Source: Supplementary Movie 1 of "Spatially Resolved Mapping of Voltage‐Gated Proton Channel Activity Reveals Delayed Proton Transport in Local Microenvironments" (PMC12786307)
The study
The authors fuse the proton channel Hv1 to pHluorin, a pH-sensitive fluorescent protein, express it in living E. coli (which have no gated proton channels of their own), and image the channels while applying voltage through micro-electrodes.

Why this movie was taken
It tests the probe under repeated electrical stimulation. Immobilised E. coli BL21(DE3) expressing Hv1-pHluorin sit between electrodes in 100 mM HEPES, pH 7.5. A 0-2.3 V square wave at 0.2 Hz (5 s per cycle) is applied continuously. Single panel: colour shows the pHluorin fluorescence ratio (405 nm over 488 nm excitation), which reports pH near the probe. The bar runs from 0.27 (white, bottom) through cyan and blue to 0.69 (near black, top), so paler means a lower ratio. Background is black. The printed voltage appears to be the applied voltage. Scale bar 1 µm. Frame interval and total duration are not stated.

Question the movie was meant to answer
Does the Hv1-pHluorin ratio change with the applied voltage, and if so, when and where in the cells?

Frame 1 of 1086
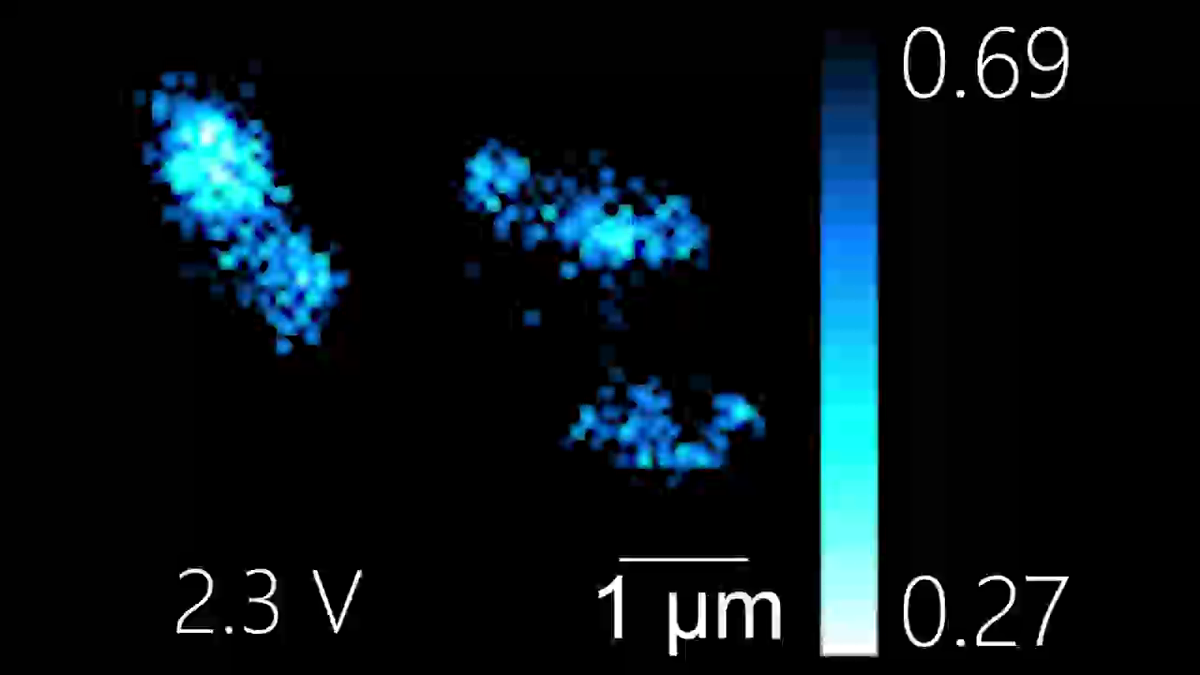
Immobilised E. coli here carry a foreign proton channel, Hv1, fused to the pH sensor pHluorin. In other work, depolarisation drives Hv1's charged S4 helix outward and opens a proton path through each subunit of the dimer; the pH gradient shifts the opening threshold, and protons then flow down their electrochemical gradient, usually out of the cell. Both Hv1 termini are cytoplasmic, so the sensor probably reads pH just inside the inner membrane. If this is ratiometric pHluorin, a lower 405/488 ratio means more acidic surroundings [PMC3086926], so proton exit should raise it. Respiration, ATP synthase and cytoplasmic buffering would oppose or reshape any change. The square wave asks whether repeated stimulation moves this ratio. The printed voltage is across the electrodes, so the membrane itself feels an unknown part of it, and electrode reactions could also alter local pH.

At 2.3 V, the bacteria are already uneven. One elongated rod, or two cells end to end, has one half with a low-ratio core near 0.4-0.45, while the other half sits mostly near 0.55-0.6. The neighbouring cells are patchy and mostly near 0.6, with one low-ratio spot mid-body. Uneven channel expression or local pH could explain this, but sparse signal also scatters the ratio, and without a 0 V frame none of it can be assigned to voltage.

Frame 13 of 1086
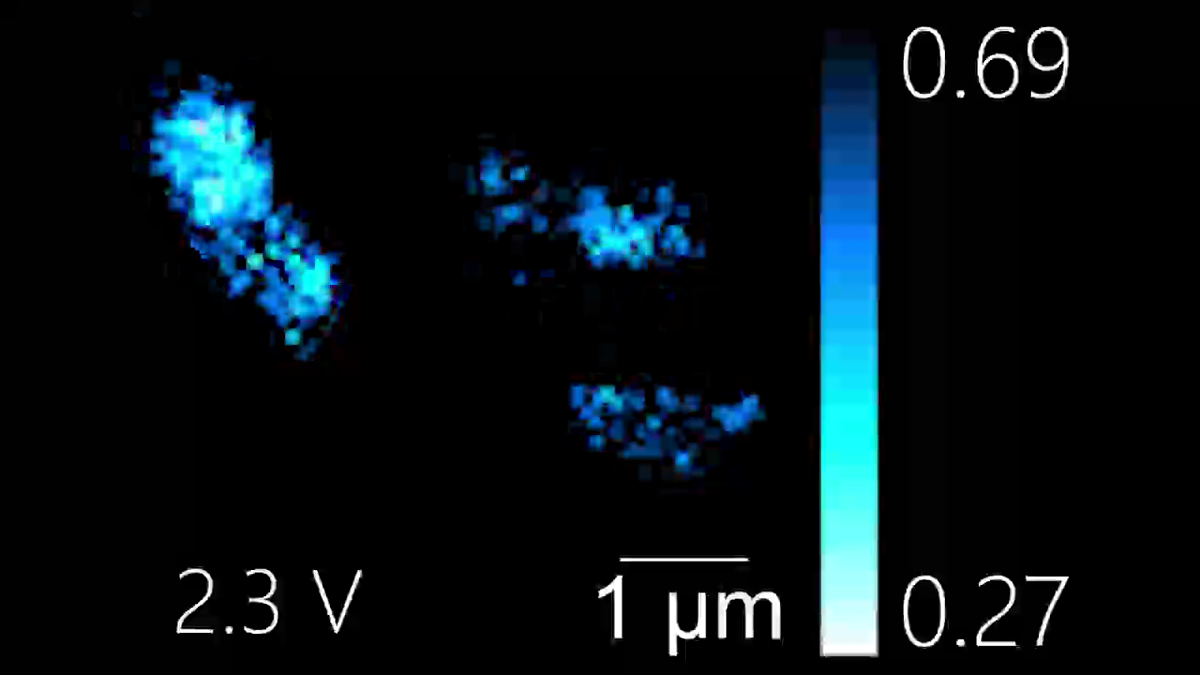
With 2.3 V held, the two neighbouring cells change together in the direction proton exit through Hv1 would predict. Between the first and last frames of this interval both lose about a third or more of their clearly visible signal, most at one pole of the upper cell, and what remains shifts from about 0.60 toward 0.62. If the voltage stepped up before the movie began, this could be the tail of a response already under way.

The elongated rod does not join this trend. Its first half fluctuates around 0.44 at the core, while its second half thins, dips to about 0.5 at its own core for a few measurements, then turns patchy again.

Missing pixels could mean a ratio above the scale's upper limit or too little fluorescence, for example from bleaching, so this is not yet evidence of proton exit. The rod's low-ratio core and the upper cell's mid-body spot persist, which makes pixel scatter alone an unlikely explanation for that pattern. A voltage response should reverse in the same cells when the voltage drops.

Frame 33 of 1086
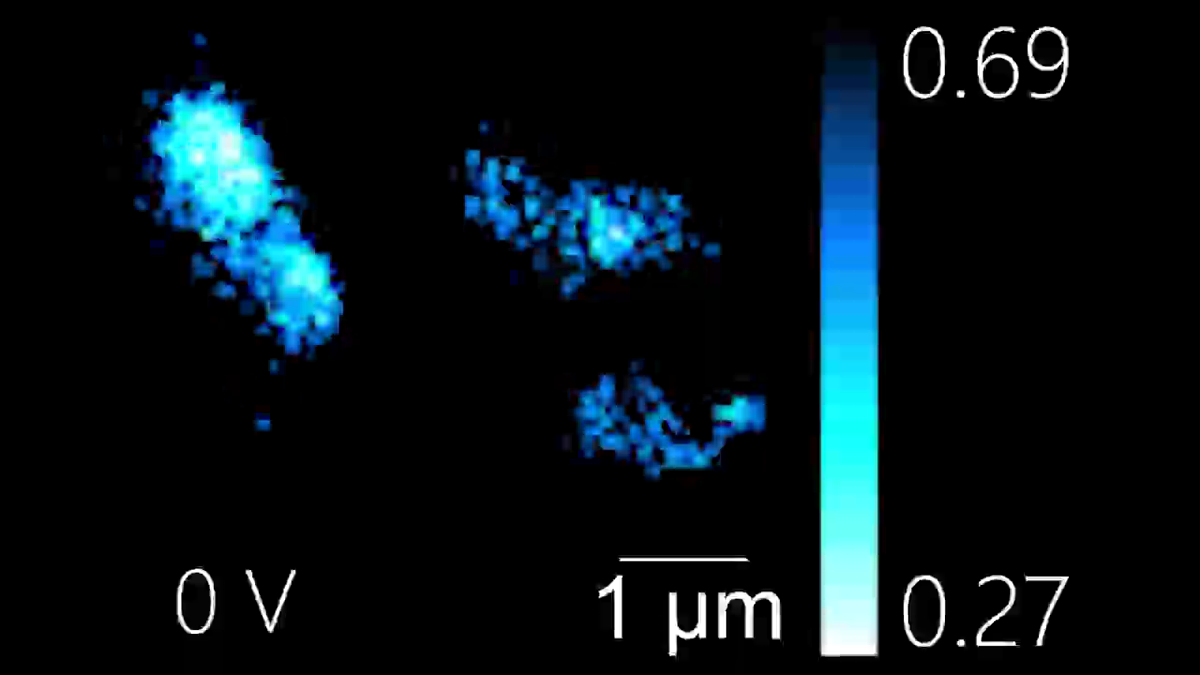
The applied voltage falls to 0 V, the first step in the movie, and the bacteria begin to reverse, as closure of Hv1 and re-acidification by metabolism and inward leak would predict. Both neighbours, which had been fading at 2.3 V, start refilling after the step, including the upper cell's sparse pole. The elongated rod's first-half core stays near 0.44-0.45 at first, then falls to about 0.38-0.40 by the end of the interval, roughly 0.3 s after the step if half-cycles are equal and last 2.5 s.

The reversal is small and noisy. The rod's second half becomes sparser and higher immediately after the step and is low again only at the end, and it had changed as much at constant voltage. The polarity at the membrane is also unknown: in other work, a 2.5 s electrical stimulus hyperpolarised unperturbed bacteria by opening potassium channels [PMC6511025]. A response to voltage should continue through 0 V and repeat at later steps.

Signal returning to the upper cell's pole makes permanent bleaching a less likely cause of its earlier loss.

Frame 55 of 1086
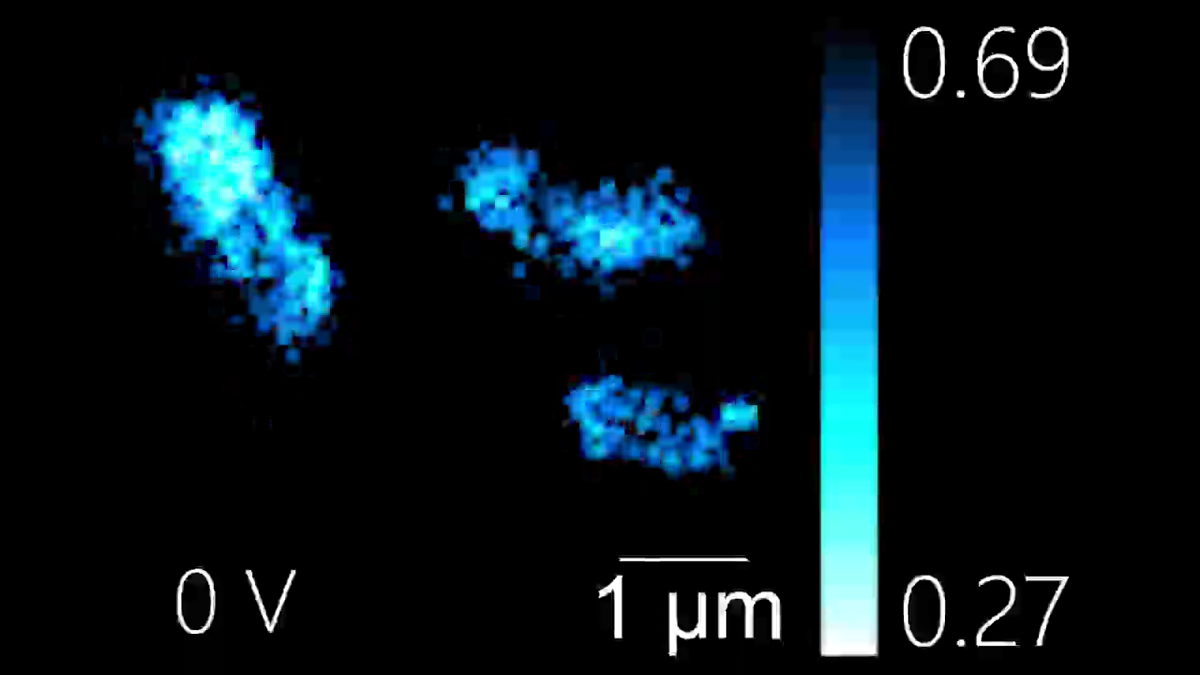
With the voltage held at 0 V, the bacteria continue to recover in the direction Hv1 closure predicts, and now the neighbours move most. In other work, respiring E. coli hold their inner membrane strongly negative, and Hv1 opens only when the proton gradient is outward, so the channel should be mostly shut and leak, metabolism and buffering would set the pH. The upper cell's once-sparse pole fills in, with its ratio falling from about 0.62 to 0.58, and the rest of that cell and the lower cell also fill.

The elongated rod has already made most of its fall: its first-half core settles near 0.37-0.40, while its second half only fluctuates. Cells recovering at different times could reflect different channel amounts or buffering, but the weaker neighbours may simply need longer to come back below the scale's upper limit.

The refilling also argues further against permanent bleaching there. The lower cell's polar spot rises and dips from one measurement to the next, so it is no evidence on its own.

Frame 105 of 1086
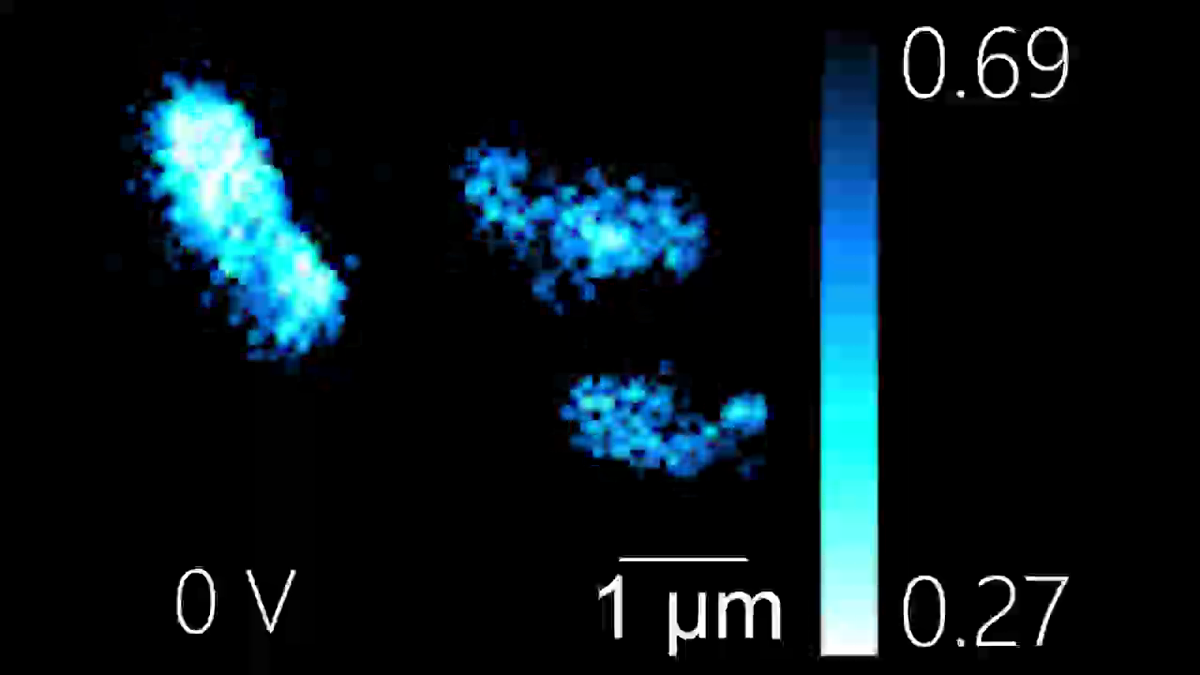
Over about 1 s at 0 V, the bacteria drift slowly together toward lower Hv1-pHluorin ratios, which fits continued re-acidification while Hv1 is closed. The rod's first-half core falls on average from about 0.39 to 0.35, the upper cell's mid-body spot from about 0.52 to 0.48, and both neighbours keep filling. The recovery that began at the voltage step is therefore flattening rather than stopping.

Large single-measurement fluctuations ride on this trend. At the very end both rod halves drop together, the first to about 0.32 and the second well below its recent level, while the upper cell's pole thins. Such a drop in one cell and not its neighbours need not be a pH change; photon noise or focus could produce it.

Mobile buffers should even out pH across a micrometre within tens of milliseconds, so lasting low-ratio spots inside one cell probably reflect probe amount or weak signal at the margins rather than standing pH differences.

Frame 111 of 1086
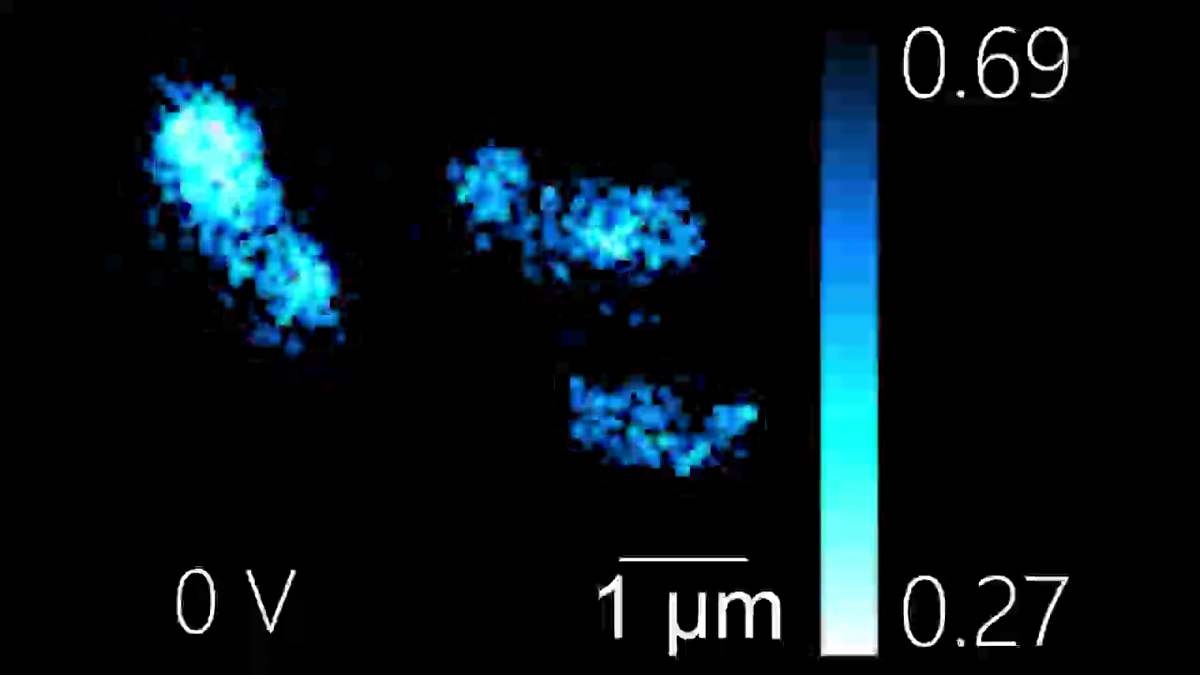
The rod's deep fall in Hv1-pHluorin ratio reverses while the bacteria remain at 0 V, so it was a brief excursion rather than the start of steady acidification. Its first half rises from about 0.3 to nearer 0.35-0.4 at the core. The second half turns patchier within a couple of frames and stays higher than at the minimum.

If the half-cycles are equal, this reversal takes about 0.2 s or less. Shifting a buffered cytoplasm that fast would need a large proton flux, probably more than respiration supplies, and Hv1 should be mostly closed. Focus or photon noise therefore remains the likelier cause, though a real pH change is not excluded.

The upper cell's pole fills briefly, then a sparse gap separates it from the mid-body, where the low-ratio spot persists; the lower cell only flickers. Signal also thins where the rod's halves meet, which would fit a division site, but low signal could mimic one.

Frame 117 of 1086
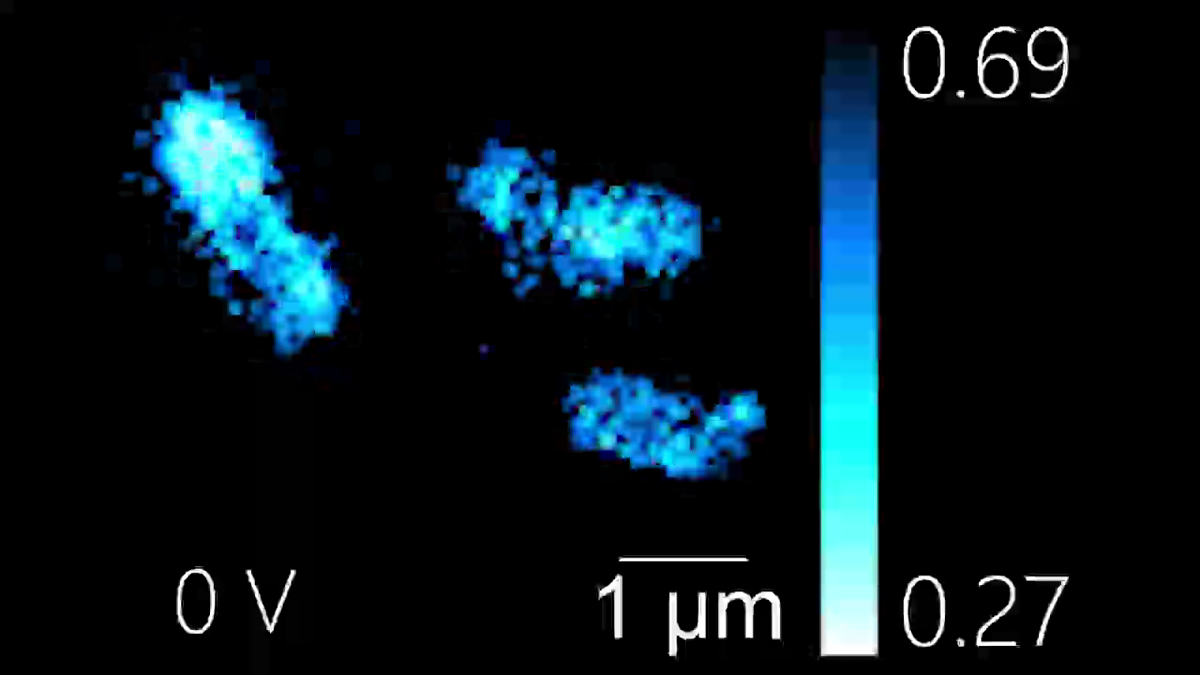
With no voltage step, Hv1 has no new drive to open, and the bacteria change only slightly. The rod's second half, the upper cell's mid-body and the lower cell fill in a little, the lower cell most, while the rod's first-half core stays near 0.35.

The filling builds over only two distinct measurements, less than about 0.1 s, and is no larger than the measurement-to-measurement scatter seen earlier at 0 V. It agrees in direction with the slow re-acidification expected while Hv1 is closed, but it is too brief to show that on its own. Focus or illumination lifting more pixels into the displayed range in separate cells is likelier than matched jumps in respiration, and 100 mM HEPES should resist a fast change in outside pH.

The gap between the rod's halves has partly filled, weakening the division-site reading.

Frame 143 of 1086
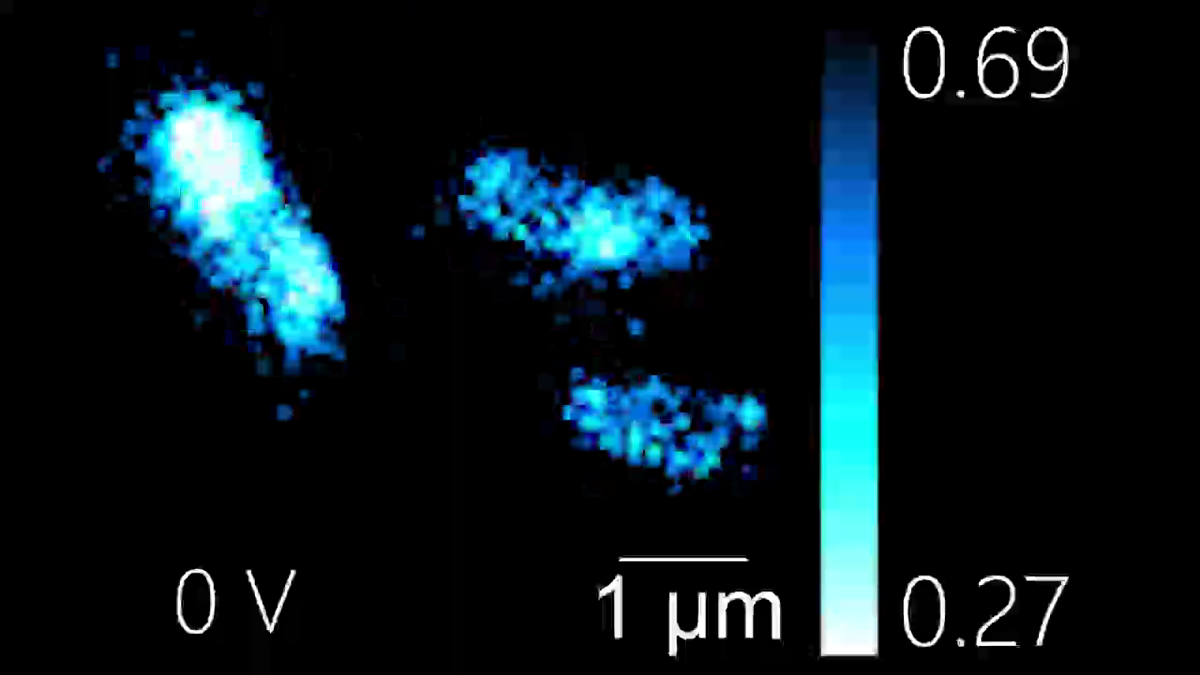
Hv1 remains undriven at 0 V, and the bacteria complete a slow, shared decline in ratio that fits acid from metabolism and inward proton leak accumulating while the channel is closed. The rod's first-half core averages about 0.34 through most of the interval, against 0.36 shortly before. The upper cell's pole and the lower cell also end slightly fuller and lower, by about 0.01 in ratio.

The rod then drops abruptly at the end, with its first-half core near 0.30 and its second half also low. This is one measurement, like the earlier deep dip, and the neighbours do not share it, so noise or focus is likelier than a sudden acid load.

The slow decline is more informative because it appears in separate cells and has lasted most of the 0 V phase. It is nearly flat now, as a pH approaching balance between leak and extrusion would be, though gradual refocusing could imitate it. A shared reversal tied to the next 2.3 V step would favour channel gating.

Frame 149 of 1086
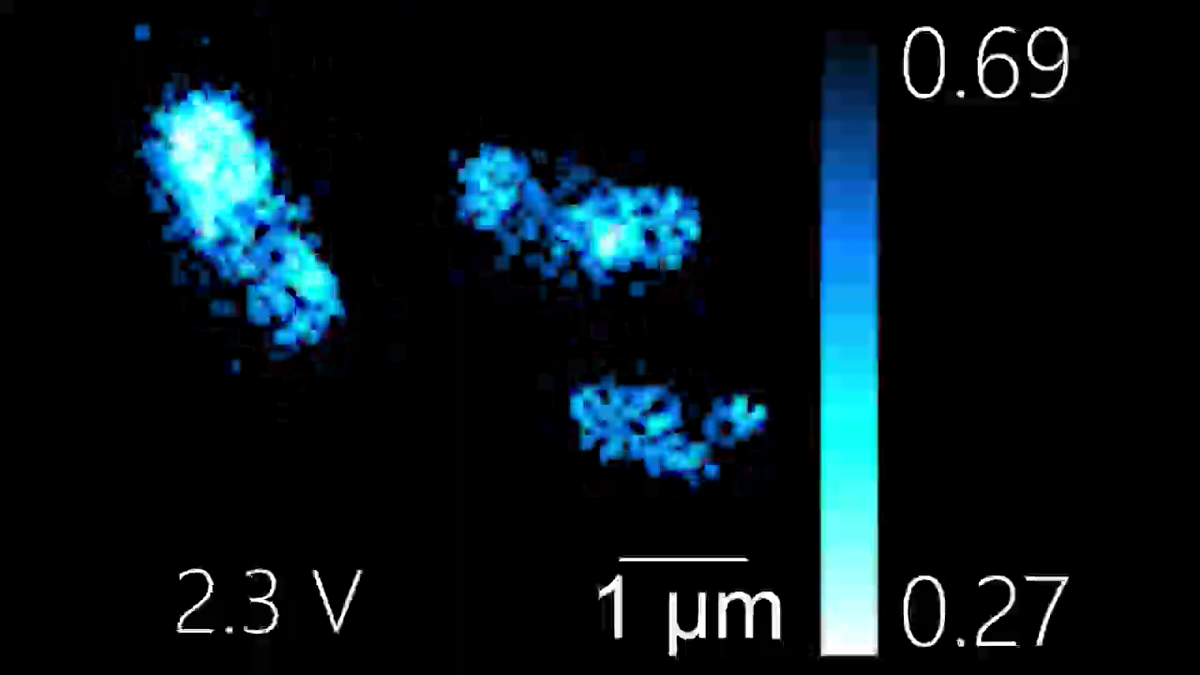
The voltage returns to 2.3 V, so if the field depolarises the membrane enough, Hv1 could now open and let protons leave, raising the ratio. The elongated rod does move that way: its first half's core goes from near the bottom of the scale to about 0.33-0.37, and after the step its second half turns patchier and higher.

This is only weak support for the reversal test I set. The core had already begun to rise while the label read 0 V, and a similar reversal happened earlier without a step. Label and measurement could be offset by one held image, but the neighbours do not join in: the upper cell's mid-body spot stays low and the lower cell flickers.

If half-cycles are equal, this interval spans only about 0.1 s. In other work Hv1 often opens over hundreds of milliseconds or longer, so a gating response could still be building. A sustained rise, repeated at later steps, would be more convincing.

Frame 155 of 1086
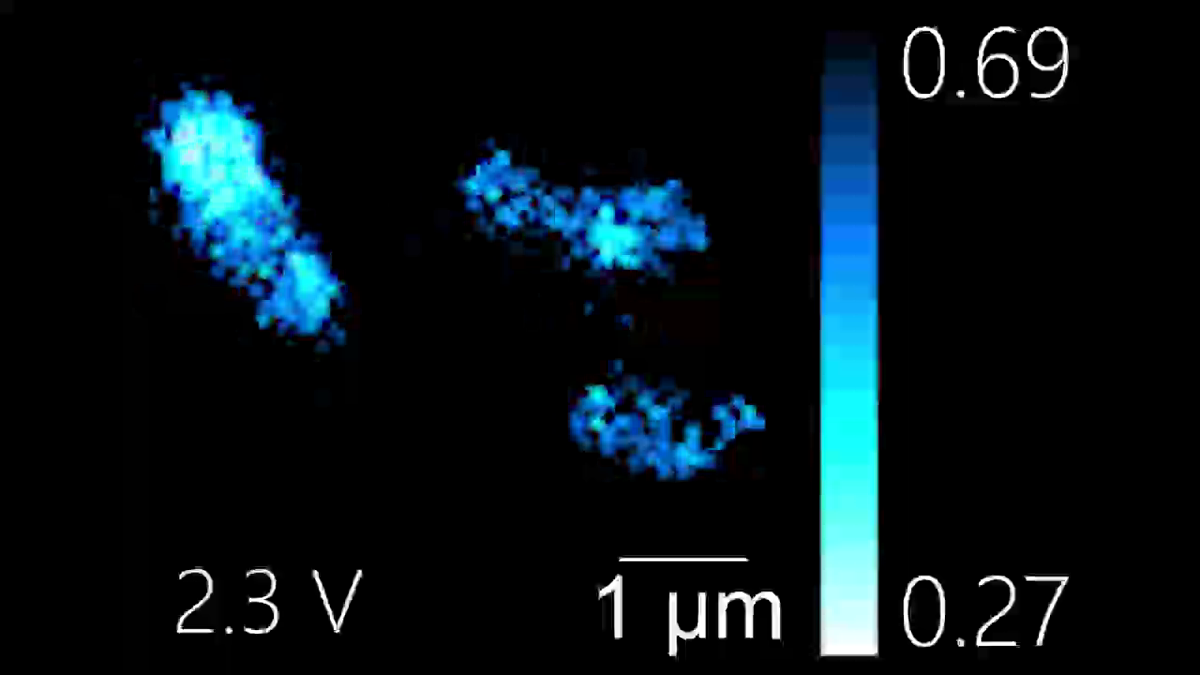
At 2.3 V, the bacteria now show what early Hv1 opening should produce: a modest rise in ratio in all three groups, if protons leave and a higher ratio means less acid. The elongated rod's first-half core loses most of its lowest values, ending near 0.38, while its second half changes little. The upper cell's mid-body spot climbs from about 0.47 to 0.51, and its flank and pole also rise and thin. The lower cell rises abruptly, then flickers without fully returning. The neighbours therefore do join in, slightly later than I judged at the step.

The shared direction strengthens the case for gating, but focus or illumination could shift all the cells too. With equal half-cycles, only about 0.2 s has passed since the step. Slow opening, small single-channel currents and cytoplasmic buffering would probably limit any real pH change by now, so a gating response should keep growing while the voltage holds.

